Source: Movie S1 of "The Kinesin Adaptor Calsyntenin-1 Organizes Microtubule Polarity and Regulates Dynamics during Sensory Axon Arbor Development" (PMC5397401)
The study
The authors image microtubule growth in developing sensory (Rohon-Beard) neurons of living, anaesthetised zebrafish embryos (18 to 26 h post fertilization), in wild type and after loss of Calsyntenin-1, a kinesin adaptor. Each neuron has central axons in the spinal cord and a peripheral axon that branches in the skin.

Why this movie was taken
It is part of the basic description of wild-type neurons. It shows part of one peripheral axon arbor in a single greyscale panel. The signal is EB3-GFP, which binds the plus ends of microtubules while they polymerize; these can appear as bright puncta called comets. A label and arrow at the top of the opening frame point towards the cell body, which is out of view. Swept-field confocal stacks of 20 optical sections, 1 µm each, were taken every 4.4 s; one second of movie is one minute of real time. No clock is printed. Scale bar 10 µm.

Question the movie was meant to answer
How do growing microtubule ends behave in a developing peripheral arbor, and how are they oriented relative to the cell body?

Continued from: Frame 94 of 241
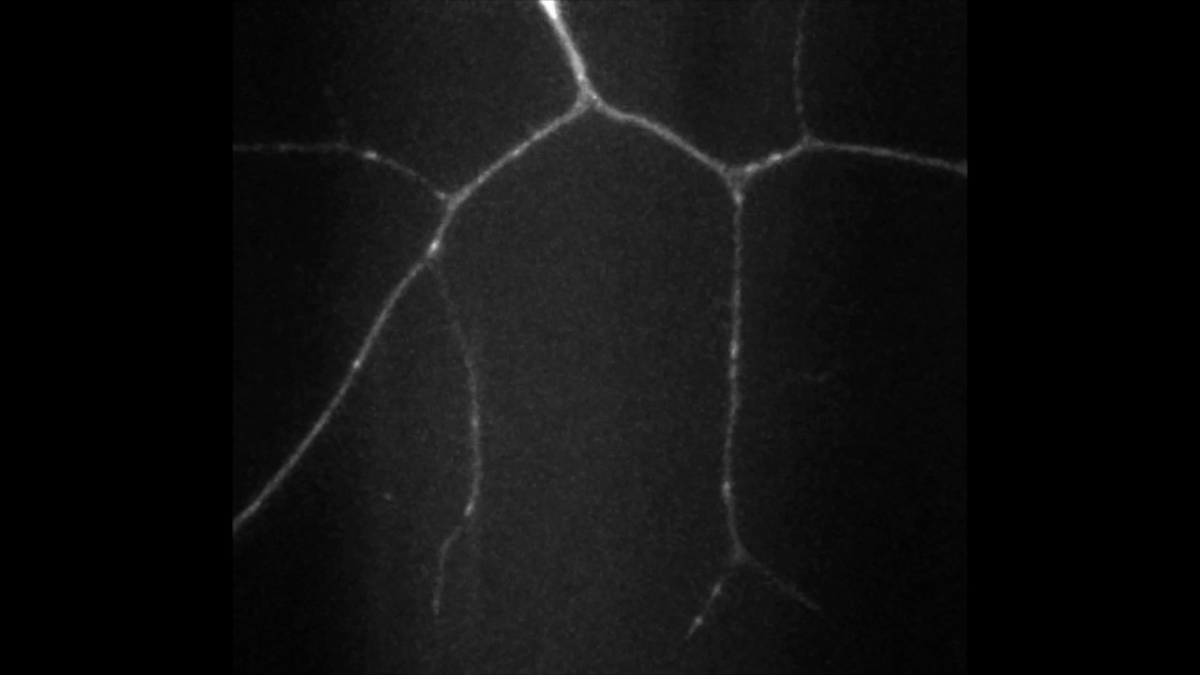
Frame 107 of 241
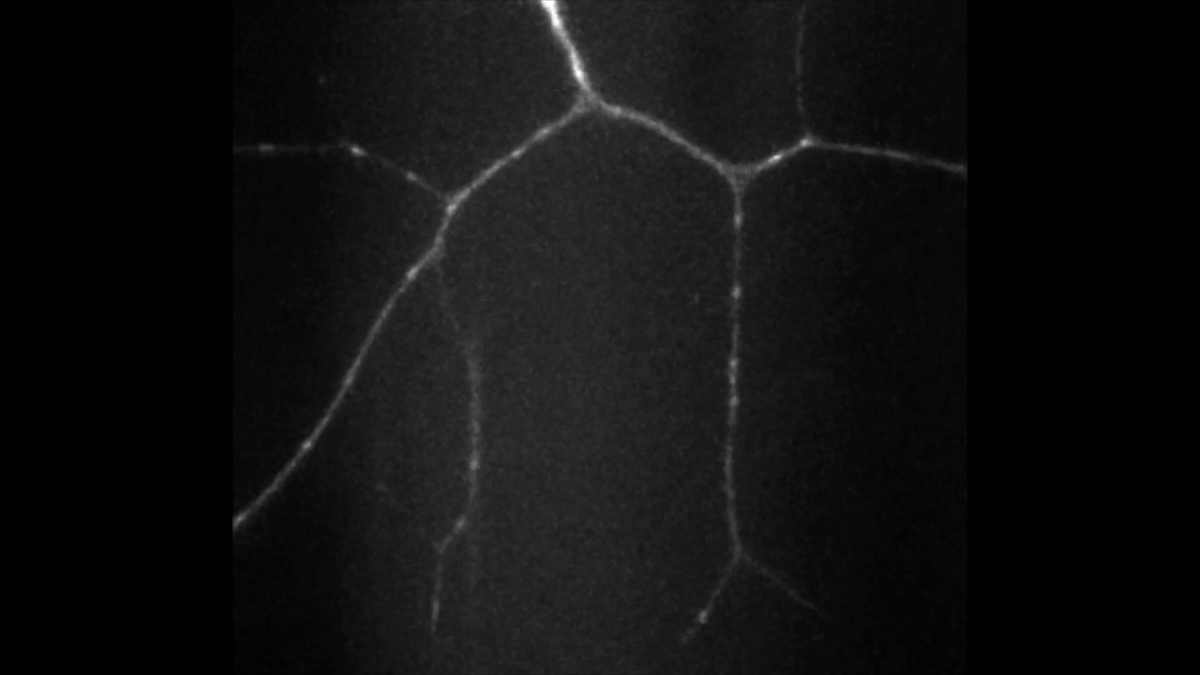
Growing microtubules are now seen entering different branches, nearly all running away from the cell body. At the second branch point of the daughter bearing the thin process, an EB3-GFP comet leaves the web and advances well into the side branch, behind a slower one. The bright punctum at the thin process's origin instead enters the thick process, where comets ahead of it also advance, so ends follow one another down a single shaft.

The exception continues in the lower straight process, where the inward comet keeps climbing toward the cell body and then fades, having grown about 3 µm in all. Higher in the same process, the upper of the two outward ends begins to look double and a fresh one appears nearer the web, so opposite growth directions coexist in one neurite. Others brighten just beyond the first branch point and at the outward side branch's next junction, so growth is renewed upstream as well.

A comet reaches the thin process's end, and the visible tip then lies slightly farther out. That could be real extension, or EB3 filling an already existing dim tip. The isolated punctum moves slightly farther from the thin process and fades.

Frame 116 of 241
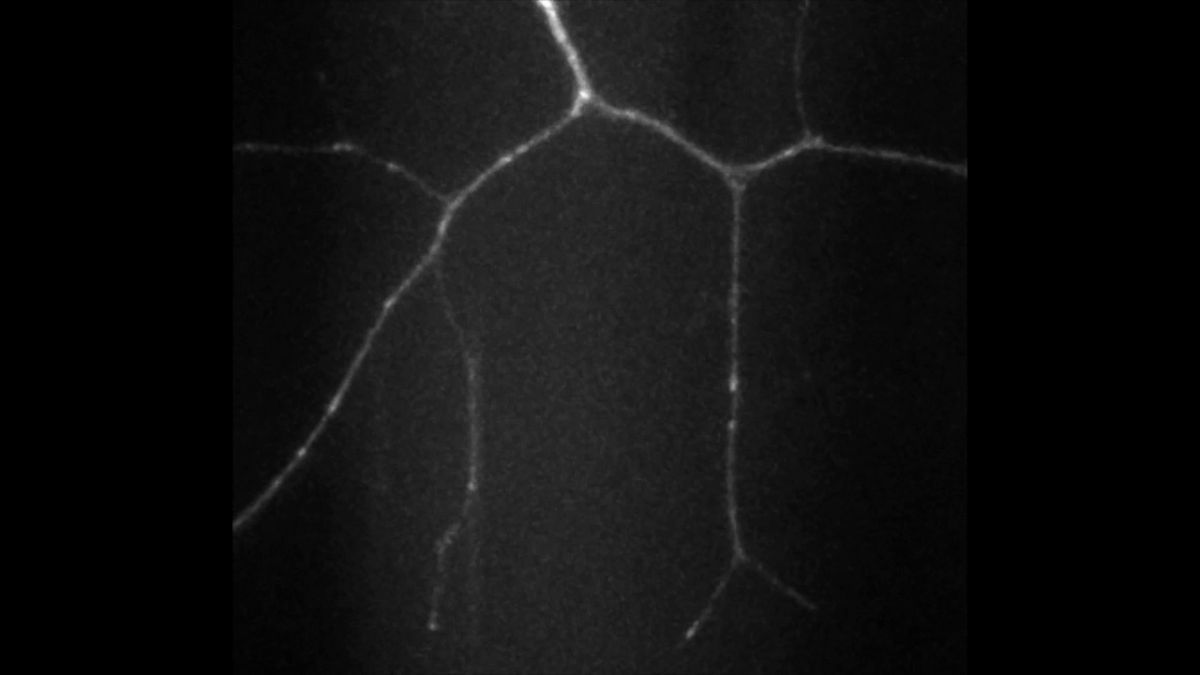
A microtubule plus end grows from the parent axon into the first branch point, so the junction is being supplied from upstream. Its bright EB3-GFP punctum descends to the web and begins to stretch into the daughter bearing the thin process; commitment to that daughter is likely but not complete.

Further out, growth still runs distally. Two comets advance along the upper half of the thick process. In the side branch opposite, the trailing comet gains on a slower leader at the kink, so speeds differ within one neurite. In the straight process the two leading outward ends gain about 2 µm each, while the two puncta above them fade, probably through paused or ended growth.

Comets also reach the visible ends of one distal-fork arm and the thin process, but neither tip clearly advances, which weakens the earlier hint of extension. The isolated punctum fades and reappears nearly in place, so over this interval it could be a stalled end moving in and out of focus. The inward comet is no longer clear, and I see no other take its place.

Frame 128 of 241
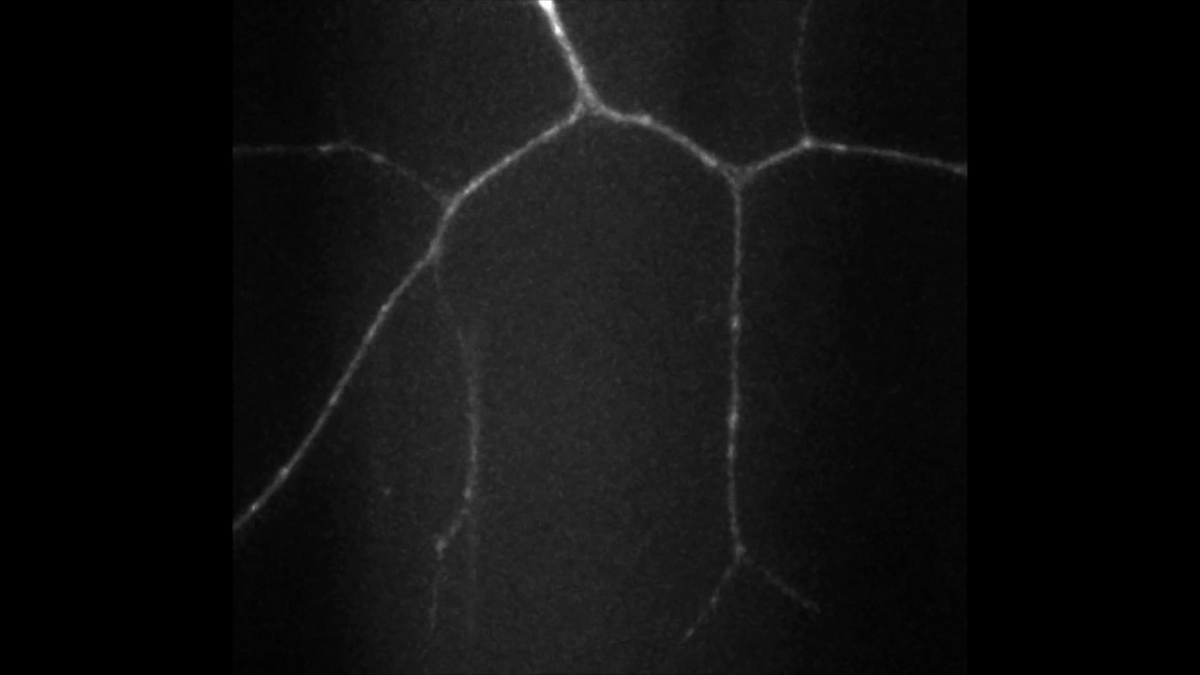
The junction fed from the parent axon now sends a plus end into one daughter. The EB3-GFP punctum that had stretched out of the first web enters the daughter bearing the thin process, then slows and dims soon after, so that microtubule probably paused or ended growth early. Further along the same daughter, another punctum reaches the thin process's origin, creeps and fades without clearly entering it.

In the opposite daughter, a fresh comet creeps to the edge of the second web with another brightening behind it. Beyond that web, a comet emerges past the side branch's next junction into the continuing branch. Comets in the thick process and in the opposite side branch, where the leader has now passed the kink, also run outward.

EB3-GFP puncta at the ends of the thin process and one distal-fork arm disappear without tip extension, suggesting that plus ends reaching tips stop growing there, perhaps on meeting the membrane or actin. I still see no clear inward comet.

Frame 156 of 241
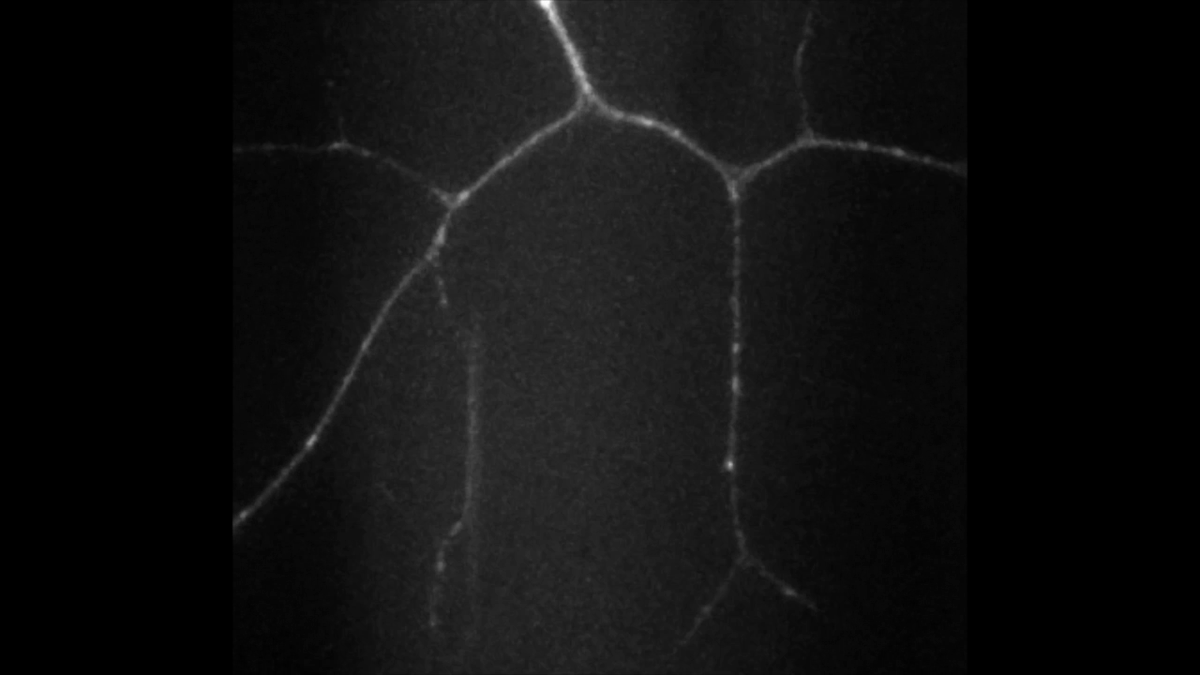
Plus ends cross the last junction of the daughter bearing the thin process, while a second microtubule grows back toward the cell body. Just beyond the first web, an EB3-GFP punctum moves up this daughter against an outward comet, the two overlapping brightly where they pass, and it fades at the web after about 4 µm. This is probably an inward plus end, so mixed orientation is not confined to distal branches.

Outward growth still dominates. The punctum that had lingered at the thin process's origin moves down its upper stretch, with another close behind, so a pause at a branch mouth does not always end growth. More puncta follow at the second web and near the origin.

Elsewhere, comets appear in both arms of the distal fork, one moving out from the fork itself, so a single junction can supply both arms over time. Straight-process comets advance about as fast as those in the outward side branch.

At the kink of the opposite side branch, a short twig is visible with a faint punctum beyond it. Similar puncta were there at the start, so this is an existing fine branch rather than a new collateral. The isolated punctum makes another short run away from the thin process and fades.

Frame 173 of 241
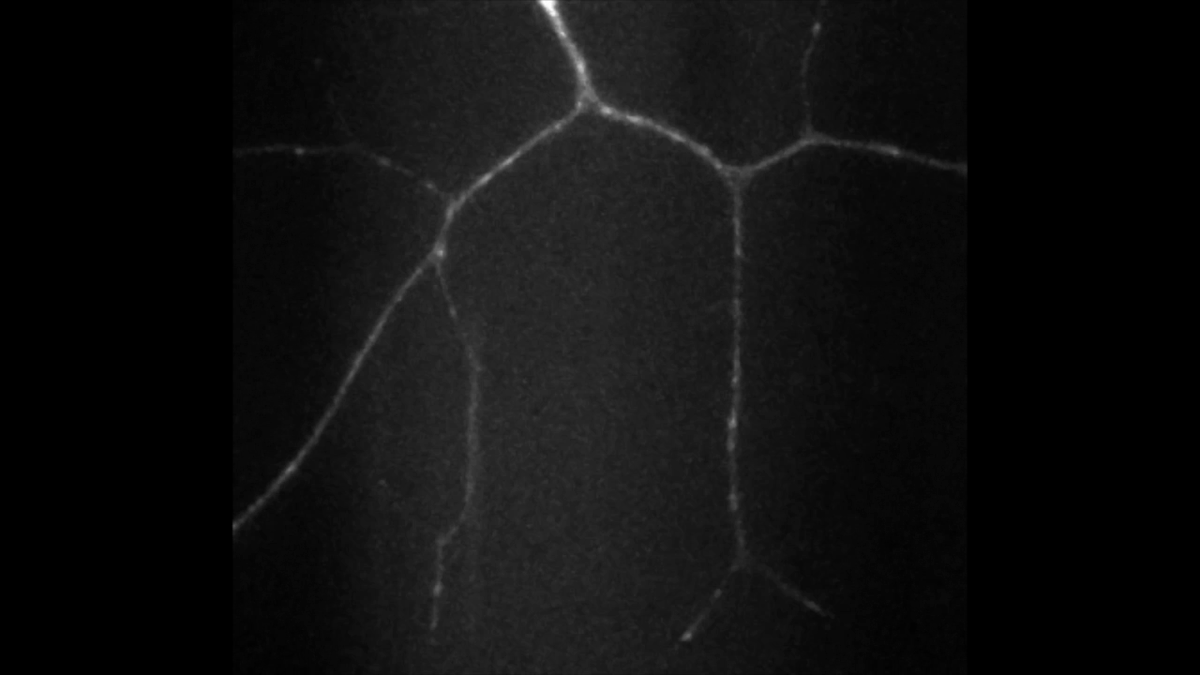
The first branch point now sends a growing microtubule into its other daughter, so parent-axon growth reaches both halves of the arbor. An EB3-GFP comet descends the parent axon, crosses the web and enters the daughter leading to the straight process; earlier, one took the opposite route. Fresh comets also run outward along that opposite daughter and the thick process.

In the thin process, one punctum vanishes partway down the upper stretch, but the next grows past that point. Its faintness there therefore reflects the fate of one end or poor signal rather than a fixed barrier; the shaft beyond shows as a continuous line.

The straight process's lower puncta advance with nearly constant spacing at about 0.09 µm per second, within the range of comets elsewhere. Ends growing at the same rate would keep their spacing, so nothing here calls for sliding or transport of a shared structure.

Comets reach both distal-fork ends; slight drift prevents a claim of tip extension. Beyond the kink, the faint punctum keeps moving away, favouring an existing dim branch. No clear inward comet appears.

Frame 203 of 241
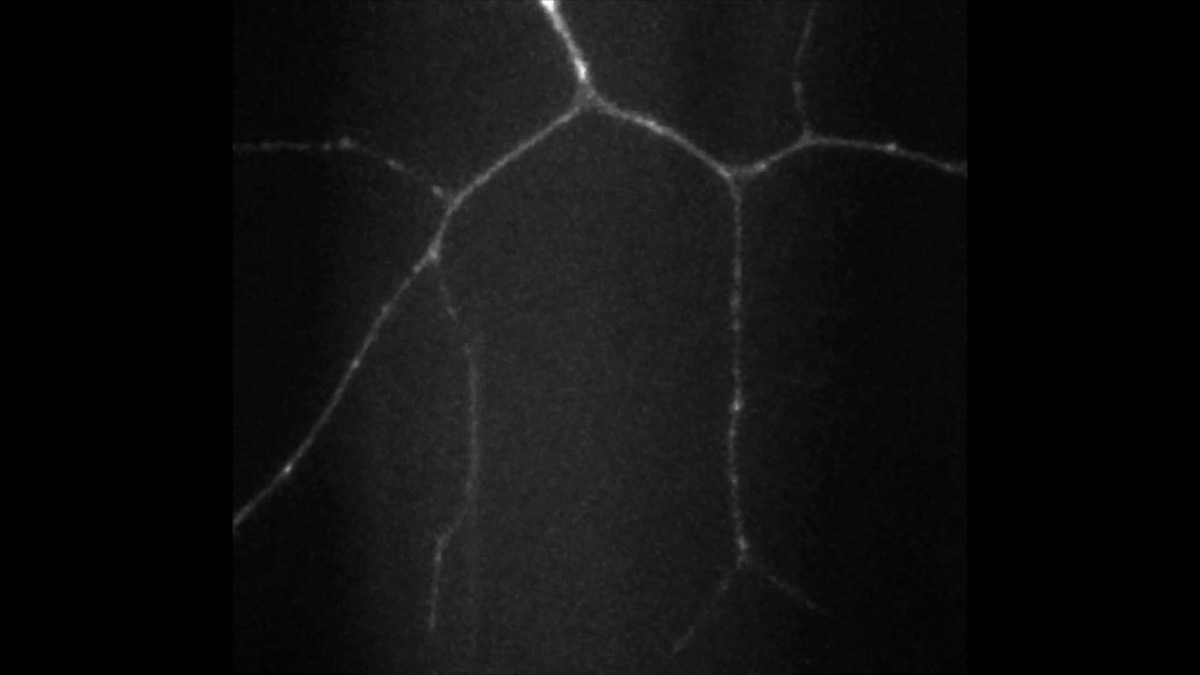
Growing microtubules leave the same daughter by different exits, so the route is set at each junction. One EB3-GFP comet passes through the origin of the thin process and advances down it. A later one reaches the second web, bends into the side branch opposite and edges outward, while another punctum arrives at the thin process's origin. The thin process's older comet vanishes about 2 µm beyond the place where the previous one was lost; a fixed barrier would stop both at the same point, so a signal dip or independent stopping is likelier.

Beyond the outward side branch's next junction, a comet leaves the web and runs steadily up the fine branch. In the parent axon, a bright plus end descends toward the first branch point, probably the next to be sorted there.

In one distal-fork arm the terminal punctum moves outward and fades, leaving the visible tip slightly farther out while the fork stays put. That favours modest extension, though a dim existing tip is not excluded. No clear inward comet appears.

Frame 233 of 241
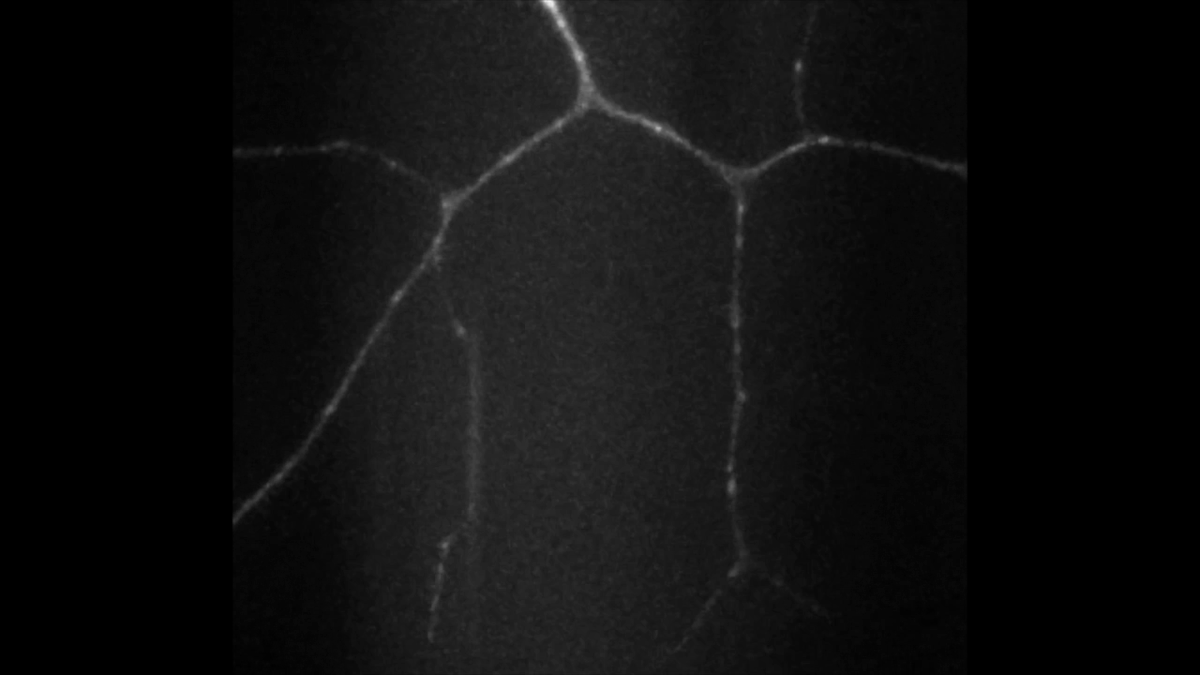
Both halves of the arbor receive growing microtubules from the first branch point. The EB3-GFP comet that was descending the parent axon crosses the web and advances steadily down the daughter leading to the straight process, and a later punctum leaves the same web into the opposite daughter.

Downstream junctions behave alike. New comets enter the straight process from its web while an older one runs most of the way to the distal fork. There, one punctum enters one arm and a later one bends into the other. In the outward side branch, a comet climbs the fine branch as another appears in the continuing one.

A plus end again grows toward the cell body in the lower straight process. Its punctum appears just short of the distal fork, climbs about 2 µm at the usual pace, and merges with an outward comet coming the other way. This is the same stretch that held the first inward comet, so a minus-end-out microtubule may persist there.

Thin-process comets dim at the faint stretch, but sharp puncta move outward beyond its blurred shaft, so poor focus there is likelier than a barrier. This process's visible end lies slightly farther out, possibly extension; the fork arm suggested earlier shows no clear further gain.

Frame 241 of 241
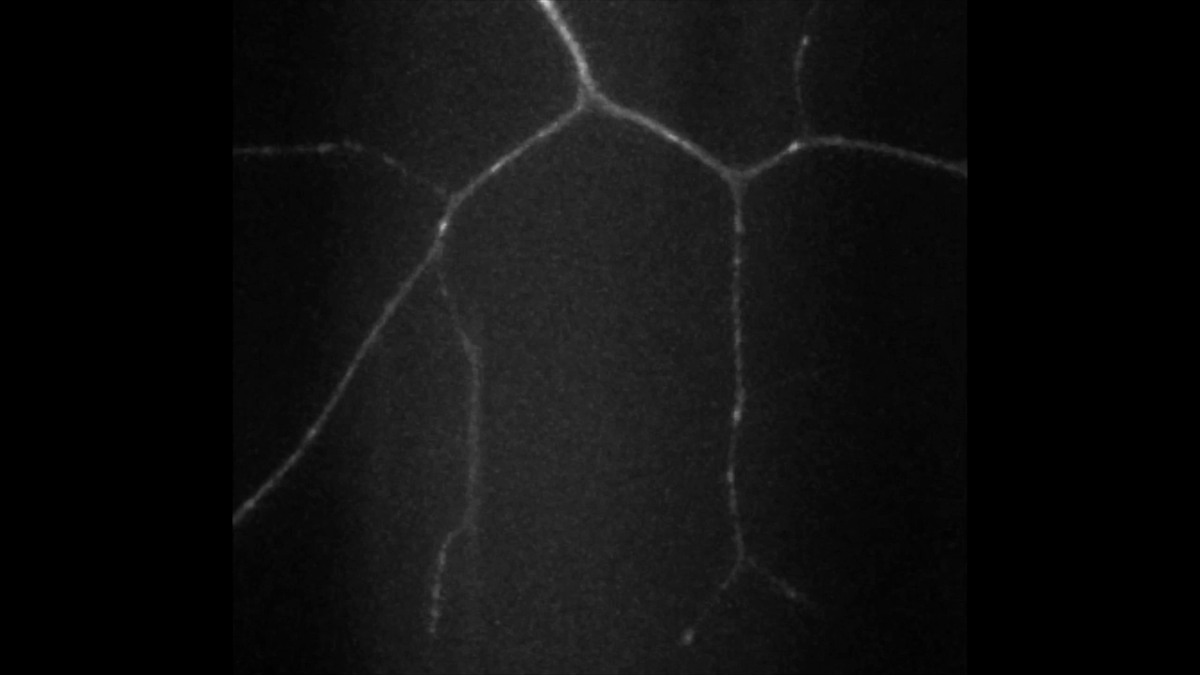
Plus-end growth runs mostly outward as the movie closes, but one more end grows toward the cell body. In the daughter bearing the thin process, an EB3-GFP punctum at that process's origin moves back up toward the second web, about 1.6 µm, and brightens there. Its neighbours hold their course: in the outward side branch a comet climbs the fine branch steadily while a new one brightens just before the junction below.

A comet reaches the visible end of one distal-fork arm as another advances along the other arm. Neither tip gains length in this interval. In the straight process, outward comets continue, while the bright spot left where an inward and an outward comet met fades.

Almost all comets in the movie ran away from the cell body, so growing microtubules are predominantly plus-end-out. The few inward ones show that orientation is not uniform, at junctions as well as within a branch. EB3 cannot report the orientation of non-growing microtubules, and brief or dim inward comets could still be missed.

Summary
A Rohon-Beard neuron supplies its peripheral arbor with microtubules that repeatedly grow, stop and are replaced. EB3-GFP binds their polymerizing plus ends, so moving puncta report growth, while fading puncta mark paused or shrinking ends, or ends lost from focus. The opening image is held until frame 30. After that each real time point stays on screen for two or three frames, so the active part holds about 100 time points and lasts a little over 7 minutes.

Comets run outward through both daughters and every order of branch at about 0.07 µm per second, with the middle half between 0.06 and 0.09. Some stay trackable for 10 µm or more. Thin-process comets dim together near frame 45 and return along the same paths, which points to focus rather than stopping. From frame 116, ends from the parent axon are seen reaching the first branch point; one takes the daughter bearing the thin process, others the opposite daughter. A few comets run the other way, toward the cell body. The main architecture stays the same; visible tips shift by at most about 1 µm, and extension is not clear.

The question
Growing ends pass through branch points, enter fine branches and sometimes reach visible tips. They are mostly oriented plus-end-out: about a hundred outward runs can be tracked, some perhaps one comet counted twice. Inward comets are rare but real. Two climb the lower straight process (frames 88–107 and 222–231), and one moves from the thin process's origin toward the second web (frames 231–241). A fourth, probable one runs back to the first web (frames 128–143). Short inward shifts at the edge of view near frames 45 and 60 are less certain.

This agrees with other work on wild-type Rohon-Beard axons, where most EB3 comets run outward and a minority inward (PMC9596160). The movie answers the orientation question for ends that are growing, in one arbor. It does not report non-growing microtubules, and dim inward comets may be missed.

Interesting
The inward comets lie close to branch points: two short of the distal fork, one probable one just beyond the first web and one between the second web and the thin process's origin. Branching might seed or retain minus-end-out microtubules, or this could be chance with so few events. I am confident of at least three inward runs, but not of the link to junctions. Counting inward comets against distance from junctions in many arbors, with and without Calsyntenin-1, would test it.

Branch-point webs send successive ends into different daughters, and some puncta that fade at a mouth later go on into the branch. Webs might regulate entry, or entry might simply follow approach angle. The differing routes are clear; regulation is a guess. Counting entries against branch angle and calibre would test it.

Comets also run in neurites almost too faint to see. A punctum beside the thin process makes four successive short runs along a faint line leading away from that process's bend (from about frames 33, 65, 90 and 122), and the twig beyond the side branch's kink carries comets from the start. These are probably very fine branches already containing growing microtubules. A membrane marker imaged with EB3 would settle this, and show whether tips extend when comets arrive.

